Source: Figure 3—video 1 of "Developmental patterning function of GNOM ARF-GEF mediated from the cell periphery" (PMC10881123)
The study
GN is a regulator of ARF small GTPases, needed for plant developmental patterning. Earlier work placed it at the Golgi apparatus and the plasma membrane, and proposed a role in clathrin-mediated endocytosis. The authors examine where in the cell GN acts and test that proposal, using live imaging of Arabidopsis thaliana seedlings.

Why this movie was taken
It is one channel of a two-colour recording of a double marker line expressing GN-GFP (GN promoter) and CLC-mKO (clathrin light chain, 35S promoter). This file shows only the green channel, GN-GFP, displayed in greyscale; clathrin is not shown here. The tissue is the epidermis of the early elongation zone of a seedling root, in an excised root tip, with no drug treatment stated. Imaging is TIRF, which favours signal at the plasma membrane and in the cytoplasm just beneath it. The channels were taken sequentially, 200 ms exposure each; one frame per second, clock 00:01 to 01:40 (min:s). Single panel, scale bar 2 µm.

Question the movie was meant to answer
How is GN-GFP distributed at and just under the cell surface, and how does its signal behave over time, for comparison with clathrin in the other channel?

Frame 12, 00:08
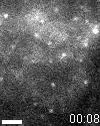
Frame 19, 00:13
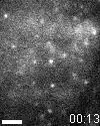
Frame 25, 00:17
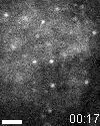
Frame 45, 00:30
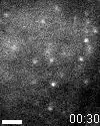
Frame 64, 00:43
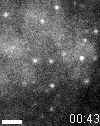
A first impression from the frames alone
One GNOM site switches on and off many times at a fixed address. The frames show GN-GFP as a compact spot here around 00:03 to 00:06, bright at 00:29 to 00:30, weak at 00:34, back at 00:35 and 00:43, faint at 00:46 to 00:49, bright at 00:51 to 00:53, nearly lost at 00:57, bright at 01:00 to 01:05, faint at 01:09 to 01:12, bright at 01:13 to 01:17, hidden or emptied at 01:20, and present again at 01:28 to 01:40. The position barely changes. Neighbouring foci often stay bright during its losses, so a whole-field focus change cannot explain all of them. I infer a lasting landmark (scaffold, lipid domain, or ER or wall contact) that GNOM binds in bouts. The bouts are spaced by some 10 to 20 s, but too few are seen to claim a rhythm. A tethered structure bobbing in depth, or repeated new assemblies at a hotspot, could look the same.

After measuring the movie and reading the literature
A lasting GNOM spot brightens and dims
One spot of the trafficking protein GNOM at the surface of a root cell stays in place and rises and falls about two-fold in brightness over seconds; after the first 26 seconds no gap of three seconds or longer was found, so switching fully off and on is not supported there.

Untested first: this film has no reference structure at the site, so it cannot tell whether GNOM molecules come and go or the whole structure moves in depth. What follows concerns one site in one film.

GNOM marks compact, long-lived structures at the root cell periphery. The first reader saw one near the cell margin seem to switch off and on at a fixed address and inferred a landmark that GNOM binds in bouts.

The brightness changes are real. Every third frame is a copy; after removing them and fitting the spot over local background, the named epochs reproduce: 114 at 27-31 s, 74 at 46-49 s, 133 at 51-56 s, 89 at 57-59 s, 142 at 60-65 s. None of 40 steady spots planted in the film varied as much, and the changes do not follow the other foci.

'Off' is not supported after 26 s. Between 27 and 78 s, 52 of 52 three-second means and 51 of 52 single frames exceed the local null. Planted gaps of 3 s or more were caught 40 times of 40; gaps of 1-2 s often escape the averaged test, and a one-second gap at 47 s or under the haze at 84 s remains possible. In the first 26 s, two windows are indistinguishable from empty, so a true return there is possible. Amplitudes fit one population, with no rhythm, although a planted two-level spot halving in brightness gives a similar spread.

The site is ordinary. In this film 21 of 22 sites fluctuate beyond planted steady spots, and four reach three dim-bright cycles. So do 75 of 84 bright sites in the Golgi-free GNfwr movie, though only 14% dim deeply and recover twice. GNL1 scores highly on that cycle count, so it is not GNOM-specific. Persistence is not universal: 10 of 22 sites here stay above threshold from 27 s.

One result is unresolved. This site's signal weakly follows the clathrin channel at the same pixels (r = 0.31, 0 of 85 shifts as large). Shared depth motion, bleed-through or nearby clathrin could cause it; it was among the highest of the sites compared.

The best reading is a lasting structure with graded signal. The paper reports stable docking, often beyond 100 s, and leaves depth open. Its Figure 3B, from this experiment, displays a track that fades and re-brightens in place, without comment or measurement; its clathrin-adaptor control also shows uneven tracks. The nearest outside analogues I opened are fluctuating weak endocytic spots and stationary contact-site puncta. What is left is a modest measurement, not a new behaviour.

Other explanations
1) GN binding in full on/off bouts at a landmark: about 10%. For: fixed address, independence from neighbours, two possibly empty early windows. Against: no gap of 3 s or more after 26 s, one-population amplitudes, no rhythm. 2) Partial exchange of GN at a lasting structure: about 30% as main cause; no direct test. 3) Depth motion of the structure: about 40% as main cause. For: TIRF depth sensitivity, paper leaves depth open, and the site's detrended signal follows the CLC-mKO channel at the same pixels (r=0.31; 0 of 85 circular shifts as large), as shared depth or bleed-through would give. Against: nothing decisive; across 17 sites the GN-CLC correlation averages 0.11, range -0.13 to 0.34, so this site was among the highest and not corrected for selection. 4) GFP bleed-through into mKO explains that correlation: untested directly; CLC excess at sites does not track GN brightness (Spearman 0.25, p=0.37, n=15). Real local clathrin is also open, though I see no fixed clathrin spot here. 5) Passing haze: main cause about 10%; it affects 79-84 s; detrended correlation 0.14-0.23. 6) Focus, laser or display scaling: under 5%. 7) Noise alone: under 1%. 8) New structures arriving at one hotspot, first 26 s only: 5-10%. These overlap and do not sum to one.

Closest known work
PMC10881123 (source, opened): same structures, fixed address, long residence; uneven kymograph brightness displayed, not measured. Nearest outside paper opened: PMC5401915 (by keyword): plant TIRF of AP2, weak spots fluctuate near detection and tracks need gap closing; same measurement issue, different protein. PMC5100027 (by keyword): stationary SYT1 ER-PM contact puncta; a possible landmark, no GNOM and no intensity traces. PMC7615741 (by keyword): endocytic condensates; scaffold analogy only. PMC6398479, PMC8748900: search abstracts only. Left as new: only a measured amplitude for a fluctuation the source figure already displays.

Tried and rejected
Rejected: two-state mixture; periodicity; common-mode focus; haze as main driver. The site is not an outlier: mid-band variation 0.27 ranks 8th of 22, and 4 of 22 sites (this one included) reach 3 cycles; 9 of 22 exceed the cycles of planted steady spots. Results against my reading: two early windows not above null; 82-84 s barely above (47 vs 38); 47 s and 84 s single frames below null threshold; 120/60 switching matches SD and minimum; 12 of 22 sites do not stay above threshold; CLC correlation 0.31 is significant by shifts and CLC signal at GN sites is above shifted positions (2.87 vs 0.16, SD 0.83), cause unresolved. The cycle metric also scores GNL1 highly.

